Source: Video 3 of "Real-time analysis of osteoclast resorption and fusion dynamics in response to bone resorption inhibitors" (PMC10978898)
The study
The authors film human osteoclasts (OCs), differentiated from blood CD14+ monocytes, on bovine cortical bone slices, and test how inhibitors of the collagenase cathepsin K affect their movement, resorption and fusion.

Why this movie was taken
It follows individual OCs treated with the ectosteric inhibitor tanshinone IIA sulfonate (T06), first at 500 nM, then at 1 µM (dose printed at the top). Each part has two side-by-side panels showing example OCs; the printed panel labels are the authors' own classification. F-actin (SiR-actin) is shown in green and can look yellow or orange over the red; it reveals the cells and their actin rings. Rhodamine-labelled bone surface collagen is red; black marks where it has been removed (roughly 5 µm deep or more). Confocal imaging, 10x objective, 72 h recordings with a frame every 7 or about 21 min; which interval applies here is not stated. No clock or scale bar is visible in the supplied frames. A panel may go blank before the other.

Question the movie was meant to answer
How do individual OCs move and excavate bone over time at these T06 doses?

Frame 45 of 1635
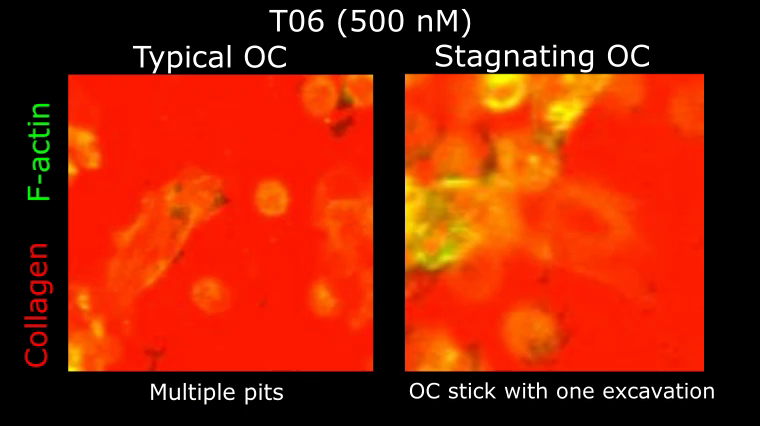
These human osteoclasts, multinucleated cells made by fusion of monocyte-derived precursors, are settled on bone and have so far removed little of its surface collagen. A resorbing osteoclast seals itself to bone with a ring of F-actin-rich podosomes; within it, the cell secretes acid that dissolves mineral and cathepsin K that cuts the exposed collagen. In other work, osteoclasts either dig a pit, release and move on, or keep eroding sideways as a trench, a mode that depends on collagen clearance keeping pace with demineralisation. T06 is thought to block cathepsin K's collagenase activity from outside its active site, so the movie asks whether cells at 500 nM still excavate, and whether they leave their pits.

In the typical panel, an elongated osteoclast is spread on mostly intact collagen, with F-actin along its margins and small dark patches at one end. These may be early excavations, but one frame cannot exclude pre-existing gaps in the bone. The compact round cells nearby are probably precursors or small osteoclasts. In the stagnating panel, cells crowd together, and F-actin is strongest in a cluster bordering dark, collagen-poor patches, consistent with resorption already under way. A fainter, spread cell lies beside it on largely unbroken collagen. Movement and stalling cannot be judged yet.

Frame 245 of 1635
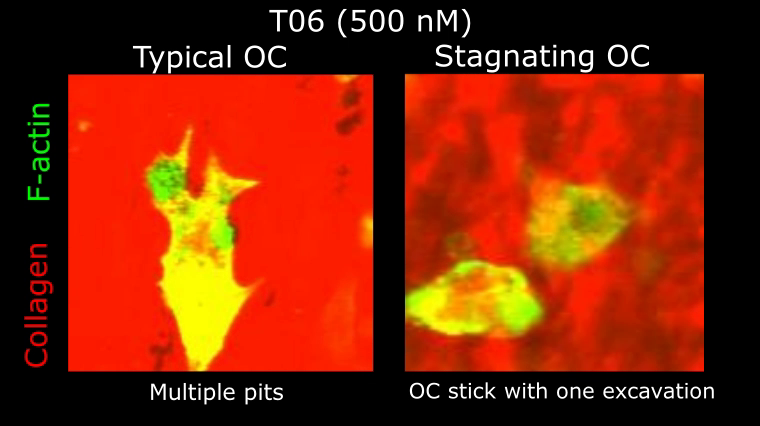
The typical osteoclast completes one dig and starts another while reshaping its body between sites. Within its thin, spread body it assembles a closed F-actin ring that stays fixed while collagen vanishes inside it, centre first, and F-actin fills the middle. That is the arrangement expected of a sealing zone around a ruffled border, the secretory membrane facing the bone (PMC5482982). By about frame 115 the ring has dispersed, leaving a round pit beneath the cell; a second ring at the cell's far end fades without leaving a mark. The cell then contracts toward the opposite side and gathers a dense F-actin disc over intact collagen, where a second, larger pit opens (about frames 148–205) while the first changes little. Its digging is therefore sequential. Other small dark marks barely change, favouring pre-existing gaps or older pits.

In the stagnating panel, the faint, spread cell noted earlier appears to be the one that stalls: a dark patch emerges beneath it, deepens in place, and the cell contracts into a compact, F-actin-rich body still centred there. Collagen is therefore being removed at one spot without sideways travel, so 500 nM T06 has not abolished excavation. A neighbouring osteoclast touches it and then separates without fusing. The sudden mottled dimming across the whole field is probably a focus or intensity change, not resorption.

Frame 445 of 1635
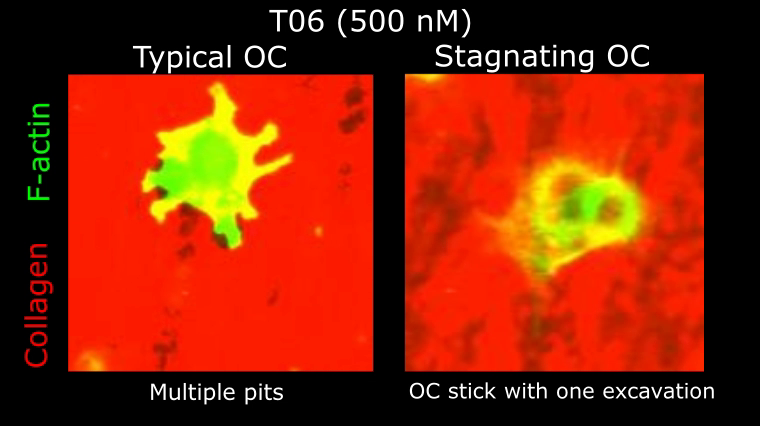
The typical osteoclast makes its third pit, again relocating its actin machinery before digging. It withdraws its long tail and draws F-actin off the first pit, leaving that round, collagen-poor hollow exposed beside it. Meanwhile a broad F-actin disc gathers over intact collagen next to the second pit, and only then does collagen disappear beneath it (about frames 271–345). Collagen loss at the second pit had already levelled off, yet dense F-actin stays over it. The cell can therefore hold an old site, perhaps deepening it beyond what the surface label reports, while it opens a new one. It compacts, then sends out blunt processes, and from about frame 406 one becomes rich in F-actin over the first pit. It has re-engaged old ground without visibly removing more collagen there.

The stagnating osteoclast spreads, contracts and extends processes but stays centred on its excavation. The cytoskeleton is therefore active, and what fails is release. Its bright inner F-actin lies on collagen-poor ground, as a ruffled border would over its pit. The two dim gaps beside this patch are mainly actin-poor parts of the cell: collagen is nearly intact under one and only partly reduced under the other. The larger neighbour has left without fusing; a smaller visitor touches or nears the cell late, then disappears, its fate unresolved.

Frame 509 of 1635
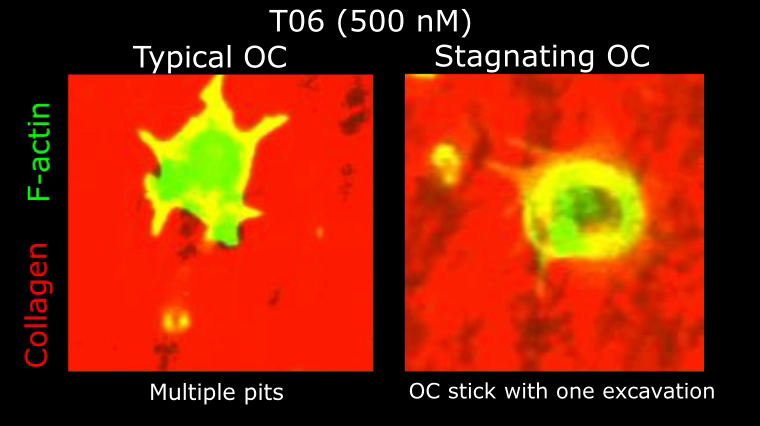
The stagnating osteoclast is still resorbing while it reorganises its F-actin over the same hollow. Collagen-poor ground beneath it grows by roughly two thirds in area, mostly by adding a lobe on one lower side and, less completely, the opposite flank. A broad actin-rich rim persists around the hollow, while the bright patch inside first shifts to one side, then breaks up, and finally settles over the newly cleared side. The patch probably includes ruffled-border actin, so its movement suggests the cell is turning its secretory surface from one direction to another, though focus at different depths could contribute. It extends and withdraws thin processes, but its body rounds up again in place. Small cells, probably precursors, appear around it and one comes to its edge; no fusion is evident.

The typical osteoclast also stays put. It trims several processes and lengthens others, while collagen keeps disappearing at the margins of its third, central pit, which widens toward the second until their actin zones nearly join. Its lower actin patch covers more of the reoccupied first pit without further visible collagen loss.

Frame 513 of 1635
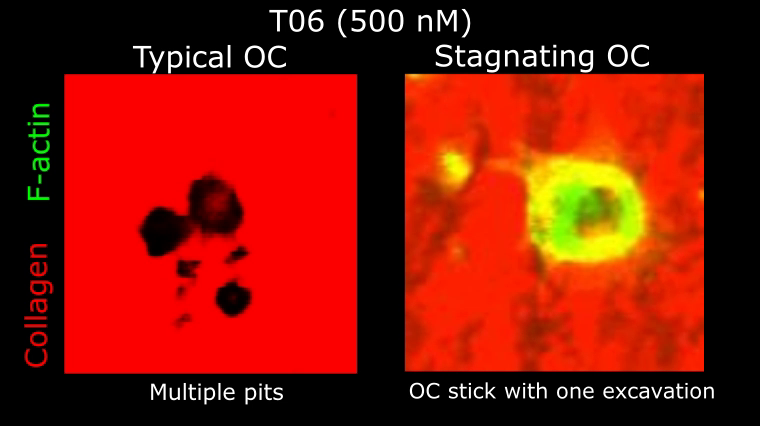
The typical osteoclast's record of resorption is at least three separate excavations: with the F-actin signal no longer shown, discrete collagen-free areas lie where the lower, edge and central pits opened in turn. The cell has not necessarily detached, because the view switches abruptly to collagen alone, with altered framing and contrast. The central and edge pits meet or nearly meet, while intact collagen separates them from the lower one, so successive digs at neighbouring sites, not a continuously advancing trench, made this pattern. Collagen signal remains in the middle of the central pit, the last to open, perhaps because digging there was shallower or collagen clearance under T06 was incomplete; this view cannot tell these apart. Smaller dark marks nearby include gaps noted earlier.

The stagnating osteoclast remains over its single hollow. Its rim becomes squarer, its lower process withdraws, and inner F-actin shifts from the lower side toward both flanks. Its adhesion structures are probably still turning over, without release from the pit.

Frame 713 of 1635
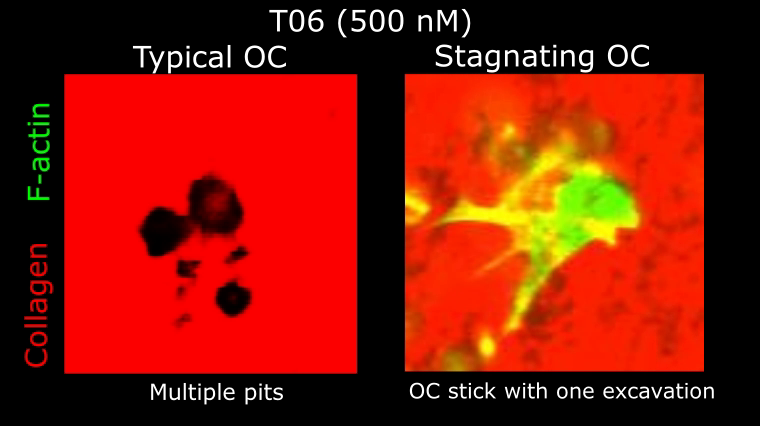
The stagnating osteoclast takes its actin rim apart, spreads and re-forms a ring over new ground beside its pit, so it redirects digging without leaving. It contracts and puts out thin processes while its rim opens, then builds a closed F-actin ring next to the hollow. That ring dissolves as the cell flattens into a broad, F-actin-poor sheet, with most remaining actin at the excavation. This looks like loss of a sealing zone, the step that normally precedes migration, so actin disassembly probably isn't what fails here.

A ring then reassembles at the same side site (about frames 650–680). Collagen inside it, which had stayed mostly intact, fades progressively until a second, smaller collagen-poor lobe lies beside the main hollow. The cell has therefore extended its excavation locally. In other work, stagnating osteoclasts likewise stay at one excavation while turning the sealing zone and ruffled border in successive directions (PMC12266958). Finally the cell extends long, branched arms, two toward small neighbouring cells, while its densest actin stays anchored in the pit. No fusion is evident.

The typical osteoclast's panel remains an unchanging collagen view, so it cannot tell us whether that cell is still resorbing.

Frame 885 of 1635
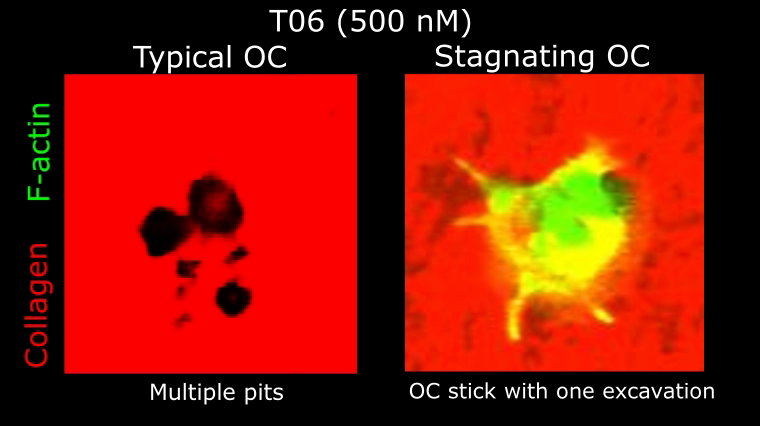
The stagnating osteoclast goes through another cycle of contraction and spreading, yet remains anchored to its excavation. It pulls in its long arms, gathers F-actin into a broad band, sends out new arms, then rounds into a compact, actin-rich body. It next relaxes into a wide, F-actin-poor sheet, keeping an actin arc and patch around the pit, before contracting again with short processes. This repeat strengthens the view that the cell can dismantle and rebuild its cytoskeleton but does not turn spreading into departure.

Actin-filled, collagen-poor ground, first a main patch with smaller lobes beside it, becomes more continuous, so the pit has probably widened slightly sideways; shifting actin could also contribute. At the end F-actin draws back from one wall, exposing a dark, collagen-free rim, a local detachment at most. Small cells come and go nearby without demonstrable fusion.

The typical osteoclast's panel is unchanged and adds no evidence about its later activity.

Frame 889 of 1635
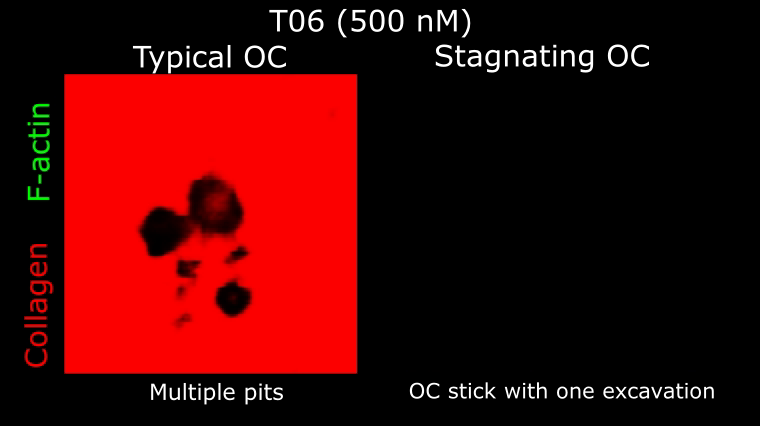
The stagnating osteoclast's record ends here with the cell still on its excavation. Its panel goes blank all at once, bone collagen included, so this is the end of the clip and not detachment or death. When last seen, the cell was compact and rich in F-actin, with only one pit wall uncovered, so whether that local withdrawal would have become release is unknown. The collagen signal beneath the cell shows that its excavation had become a main hollow joined to a smaller side lobe, so it was stationary but not inactive; the depth of either part remains unknown.

The typical osteoclast's pits are unchanged. Together, the two records show that at 500 nM T06 one cell dug several pits one after another while another slowly extended a single excavation, and neither left a long continuous trench. Because both had the same dose, the difference probably reflects variation between cells, such as how much cathepsin K each makes or how firmly it adheres, but two selected examples cannot test this or show T06's effect without untreated cells.

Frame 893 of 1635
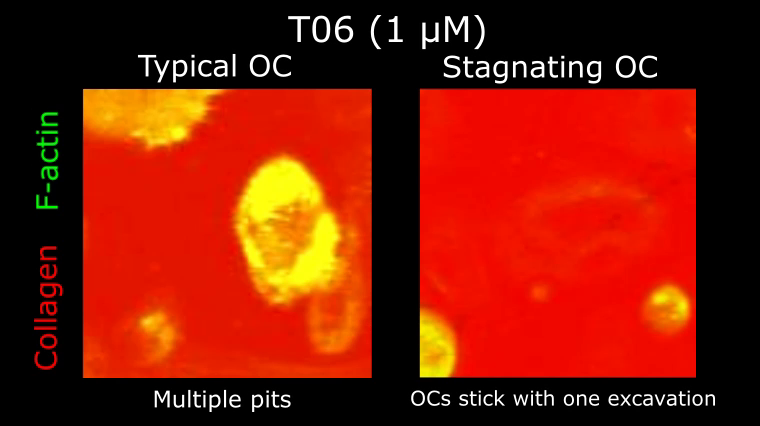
Different osteoclasts now appear at 1 µM T06, shown from an early stage with almost no collagen-free bone, so nothing here is a response of the earlier cells to a higher dose. The doubled dose tests whether stronger block of collagenolysis limits digging or release further.

In the typical panel, an oval osteoclast has already polarised its F-actin into a thick, uneven peripheral band around a mottled, actin-poorer centre. That resembles an actin ring assembling for resorption, but no clear pit lies within it, so sealing or acid secretion is not shown. A fainter, elongated ring-shaped cell abuts it, and part of a large cell lies nearby; contact alone does not show fusion.

In the stagnating panel, a broad, faint actin outline on intact collagen is probably a thinly spread osteoclast not yet organised to resorb. The compact, actin-rich cells at the margins could be precursors or small osteoclasts. Any stagnation must therefore develop later.

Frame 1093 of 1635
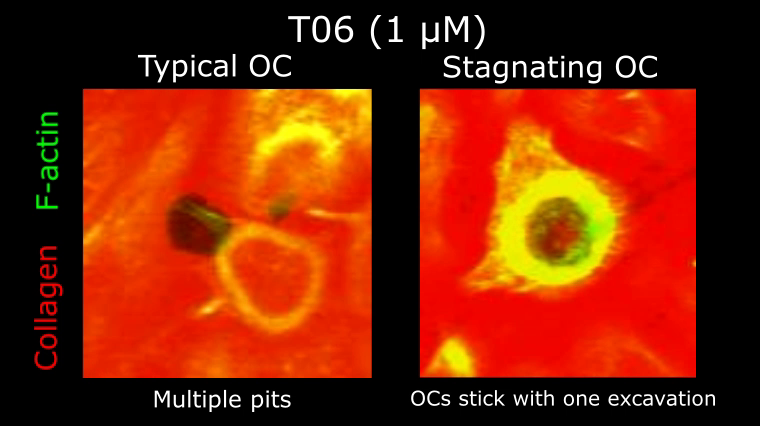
The typical osteoclast digs at successive sites at 1 µM T06, so this dose does not stop collagen removal. It shifts sideways, uncovering a small new collagen-poor spot, and assembles a closed actin ring on fresh bone. Collagen disappears beneath the ring in patches that merge into a larger pit, supporting that ring as a sealing zone. The cell swings its body away but long holds on by an F-actin-rich end inside the pit. Its exit is abrupt: around frame 1066 it rounds into a dense oval body beside the fully exposed pit, then several compact, actin-dense bodies lie there, and by about frame 1081 they are gone. This looks more like rounding up, detachment or breakup than orderly migration. Death is possible, but nothing here reports it, and other small cells could be involved. The faint ring-shaped cell seen next to the pit afterwards, with thin actin strands, is probably another cell.

The other osteoclast builds its resorption site without travelling. A round hollow darkens inside a faint actin ring already outlining it, and the ring thickens into a broad collar with short processes as the hollow widens. Some collagen signal remains in the floor, perhaps incompletely cleared matrix. The surrounding streaky dimming largely reverses, so it probably reflects focus or contrast rather than resorption. Stagnation cannot yet be told from ordinary pit formation.

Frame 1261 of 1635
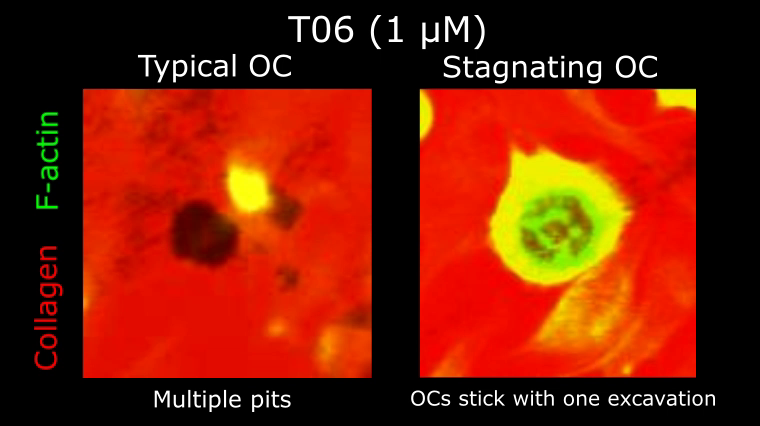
The stagnating osteoclast keeps digging in place, so its identity as a stalled cell is now better supported. It pulls in first its lower and then most of its upper process and rounds up around the same hollow, still ringed by a dense actin collar. The collagen-poor area beneath it grows by about a third, first under one flank of the collar and then all round. Collagen in the floor fades and breaks up while F-actin patches strengthen over it, probably ruffled-border actin, as in other pit-forming osteoclasts (PMC5482982). Matrix is still being cleared, slowly, under 1 µM T06. A faint neighbour spreads against its lower edge, with no fusion evident.

In the typical panel, an actin-rich osteoclast passes over the small pit, which is darker and roughly twice as large once it has left. That visitor has probably reworked another cell's excavation. Faint actin repeatedly enters and leaves the large pit, whose outline grows only modestly, partly perhaps through focus. A third small collagen-poor spot appears beneath the faint spread cell, just where it shows a local F-actin patch, so that cell is the likeliest maker. Finally a compact, actin-rich cell settles between the pits; it could be a newcomer, since the original digger was last seen rounding up or breaking apart.

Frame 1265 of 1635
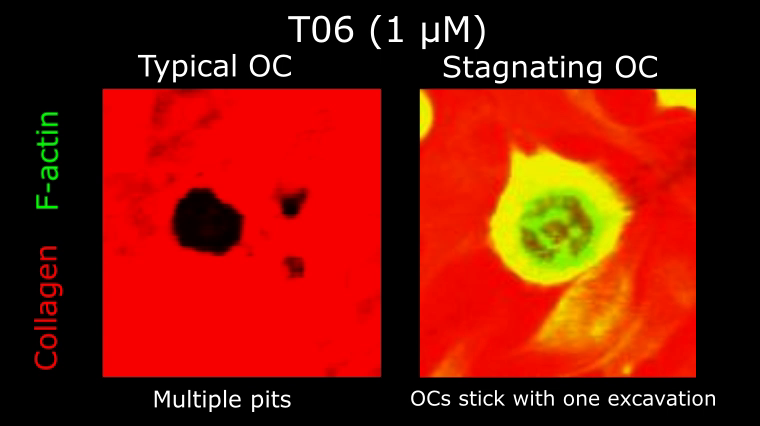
The typical site's resorption record at 1 µM T06 is three discrete excavations, one large and two small, with intact collagen between them. The osteoclasts here therefore cleared matrix in separate episodes and did not erode sideways as a trench. The panel switches abruptly to a collagen-only, higher-contrast view, so the compact cell has not necessarily left. The bone where it sat shows no pit, so its strong F-actin there had not yet led to detectable digging, although saturated contrast could hide shallow loss.

The large pit is almost free of collagen signal across its floor, showing that one prolonged occupation could still clear surface matrix thoroughly despite the inhibitor. The two small pits are patchier, one with a dark core and fainter arms and the other mottled, probably because digging there was shallower or ended sooner. Because different cells worked at this site, the pit count is not the output of one osteoclast.

The stagnating osteoclast is unchanged, still collared around its single hollow.

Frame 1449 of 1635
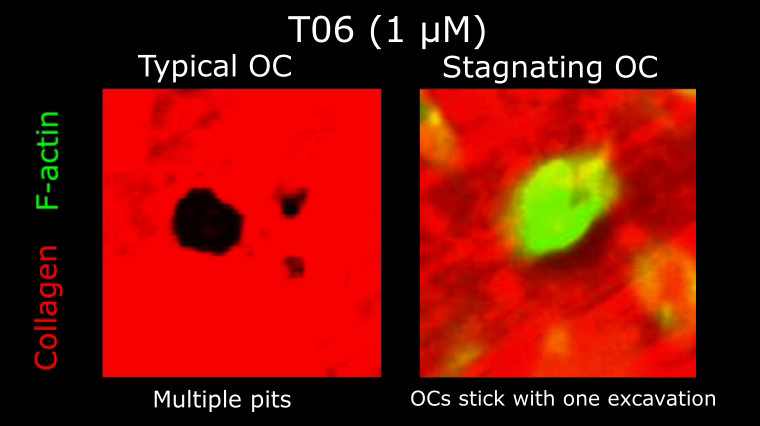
The stagnating osteoclast stays on its single excavation while its F-actin changes from a collar around the hollow to a dense mass over all of it. The mottled floor disappears early under actin, with only a faint central trace of collagen signal. The actin over the floor probably combines the ruffled border with cell body lying in the hollow, so this need not mean digging has ended. The collagen-poor area still widens, but only by about a tenth before the view blurs, much less than while the collar was forming. Erosion is therefore slowing while the cell stays engaged, which in other work defines stagnating activity under cathepsin K inhibition (PMC12266958). The actin collar over intact collagen then thins; the further apparent broadening coincides with blurred cell edges and mottled dimming of the bone, so a focus shift may explain it.

Late on, an irregular gap opens in the actin, and the cell narrows and draws back from its lower wall, exposing a dark, collagen-poor crescent. That is partial detachment, since the rest of the cell still occupies the pit.

The neighbour rounds up and moves away, so contact did not lead to fusion. The typical site's pits are unchanged.

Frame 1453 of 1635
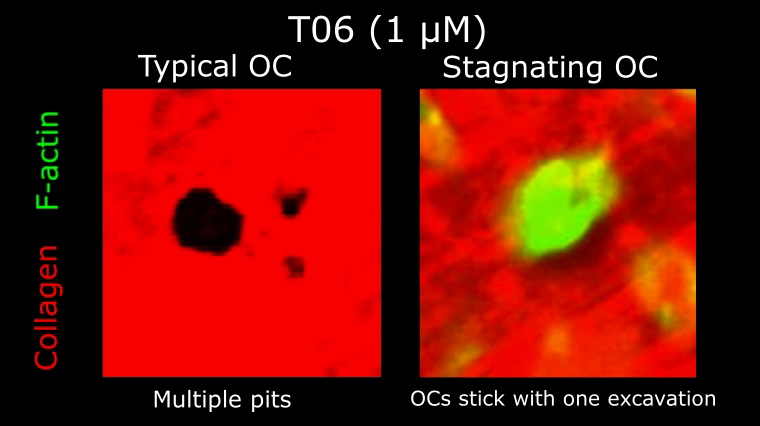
The stagnating osteoclast has not visibly changed: it still fills most of its excavation with dense F-actin, with the same small actin-poor gap inside and the same dark, collagen-poor crescent along the wall it has drawn back from. The partial detachment has therefore neither spread into release nor been reversed by resealing. The neighbouring cells and bone texture are also the same, so this is probably too short an interval, or a held image, and shouldn't be read as a pause in actin turnover or digging. Whether the cell will leave this pit at 1 µM T06 remains open.

The typical site's three pits are unchanged in the collagen-only view, which adds nothing about its cells.

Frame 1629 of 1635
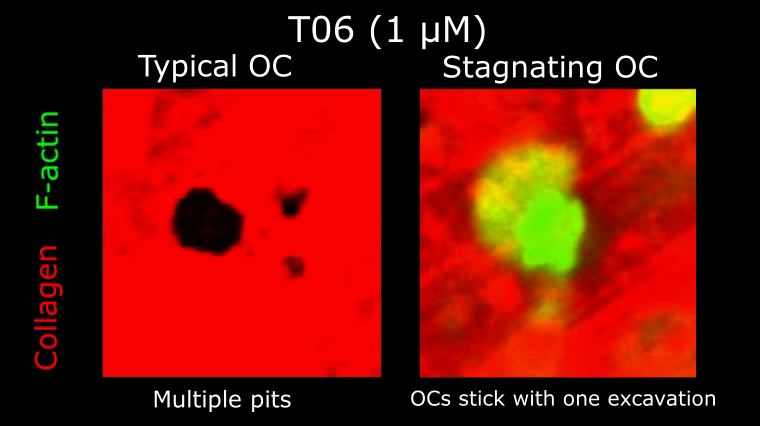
The stagnating osteoclast comes close to leaving its excavation, then moves back in. It first draws its body onto intact collagen beside the pit, uncovering much of a dark floor with only dim collagen signal, but keeps a dense F-actin band inside along one side. While held there it puts out blunt, lobed processes, and faint actin wisps cross the exposed floor, perhaps trailing attachments or a visiting cell. It then compacts, and late on dense actin refills most of the pit while a broad, actin-poorer part spreads over neighbouring collagen, leaving a dark strip along one wall. Motility is therefore intact; the pit attachment never fully releases. Renewed digging is possible but not shown.

The hollow, now largely exposed, is about as wide as the collagen-poor area last seen clearly beneath the cell. The earlier widening was therefore real, and it has now stopped or become too slow to see. Small cells pass nearby without demonstrable fusion, and the typical site's pits are unchanged.

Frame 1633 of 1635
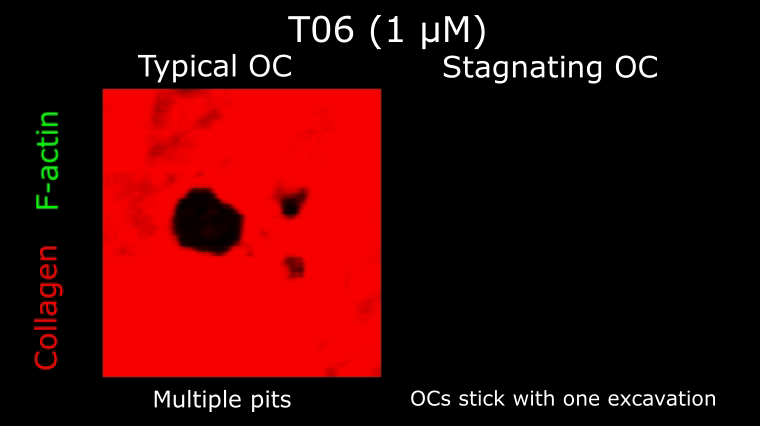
The stagnating osteoclast's record ends with the cell still holding its excavation: the whole panel, bone collagen included, goes blank at once, so this is the end of the clip and not detachment or death. When last seen, dense F-actin filled most of the pit and an actin-poorer part of the cell lay over neighbouring collagen. Whether it was resealing to dig again or about to leave is unknown.

The typical site's three pits are unchanged. At both doses, then, the chosen sites show either several separate pits or one persistently occupied hollow, with no long trench. Osteoclasts under T06 can still clear surface collagen and rebuild their actin; the stalled ones fail to complete release. Slower collagen removal probably favours pits over trenches, as in other work on cathepsin K inhibition, but why some cells stay attached is unresolved. Four selected examples without untreated cells cannot establish a drug or dose effect.

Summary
Osteoclasts resorb bone by sealing onto it with F-actin, acidifying the enclosed space and cutting exposed collagen with cathepsin K; they must then release to dig elsewhere. Times are movie frames, because no clock is shown. At 500 nM T06, the typical osteoclast made three pits in turn, each opening under an F-actin ring or disc (about frames 82–118, 148–205 and 271–345), and the collagen-only view at frame 513 confirmed them. The stagnating osteoclast opened one hollow by frame 245, widened it, and added a side lobe within a re-formed ring (about 650–710). It cycled between contraction and flat spreading, but was still there when its record ended at 889.

At 1 µM (from frame 893), an osteoclast left a small pit, formed a ring on fresh bone and opened a large pit there. Near frame 1066 it abruptly rounded up, and compact bodies at the site then vanished, so detachment or death is as plausible as migration. Other cells probably enlarged the small pit and made a third. The stagnating osteoclast collared a single hollow by 1093, widened it ever more slowly until about 1351, partly withdrew and re-entered by 1629. Its panel blanked by 1633 with release never seen.

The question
The movie answers partly. It clearly shows two behaviours at both doses. Typical sites carry discrete pits, some meeting or nearly meeting, with no long trench (513, 1265); at 500 nM one cell digs them sequentially, whereas several cells contribute at 1 µM. Stagnating osteoclasts stay motile in shape and keep eroding, but hold one excavation (245–885; 1093–1629), slowing clearly at 1 µM. For contrast, the paper's Video 2 shows an untreated osteoclast eroding a continuous curved trench and another leaving a pit. This movie itself has no untreated cells. The authors' legend puts the two behaviours at about 75% and 25%; four selected examples cannot test that, or a drug or dose effect. Held images suggest that the stagnating panels play one source image about every four frames, compatible with 72 h at roughly 21 min intervals. The typical panels advance faster, so frame counts should not be compared between panels as speeds.

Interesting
1. Stagnating osteoclasts lose and rebuild their actin rims without leaving (513–885), and one nearly exits while an actin band stays inside the pit (1449–1629). Release may fail at residual adhesions, not at ring disassembly. Moderately sure of the behaviour, unsure of the cause. Test: image integrin αvβ3 or vinculin with actin, and perturb integrin binding.

2. The typical 500 nM osteoclast digs in sequence, yet keeps F-actin over its second pit while opening the third and later re-engages the first (271–509). Old sites may stay sealed, or be deepened beyond the labelled layer. Sure of the order; whether old sites still resorb is unknown. Test: a bone-bound pH probe with faster, depth-resolved imaging.

3. In the 1 µM stagnating cell, widening slows while floor collagen lingers, fading as F-actin strengthens over it (1093–1351). Slow collagen clearance may set how long a cell stays. Fairly sure of the slowing, unsure of the cause, since depth and focus could mimic residual collagen. Test: measure mineral, collagen and pit depth across doses with untreated controls.

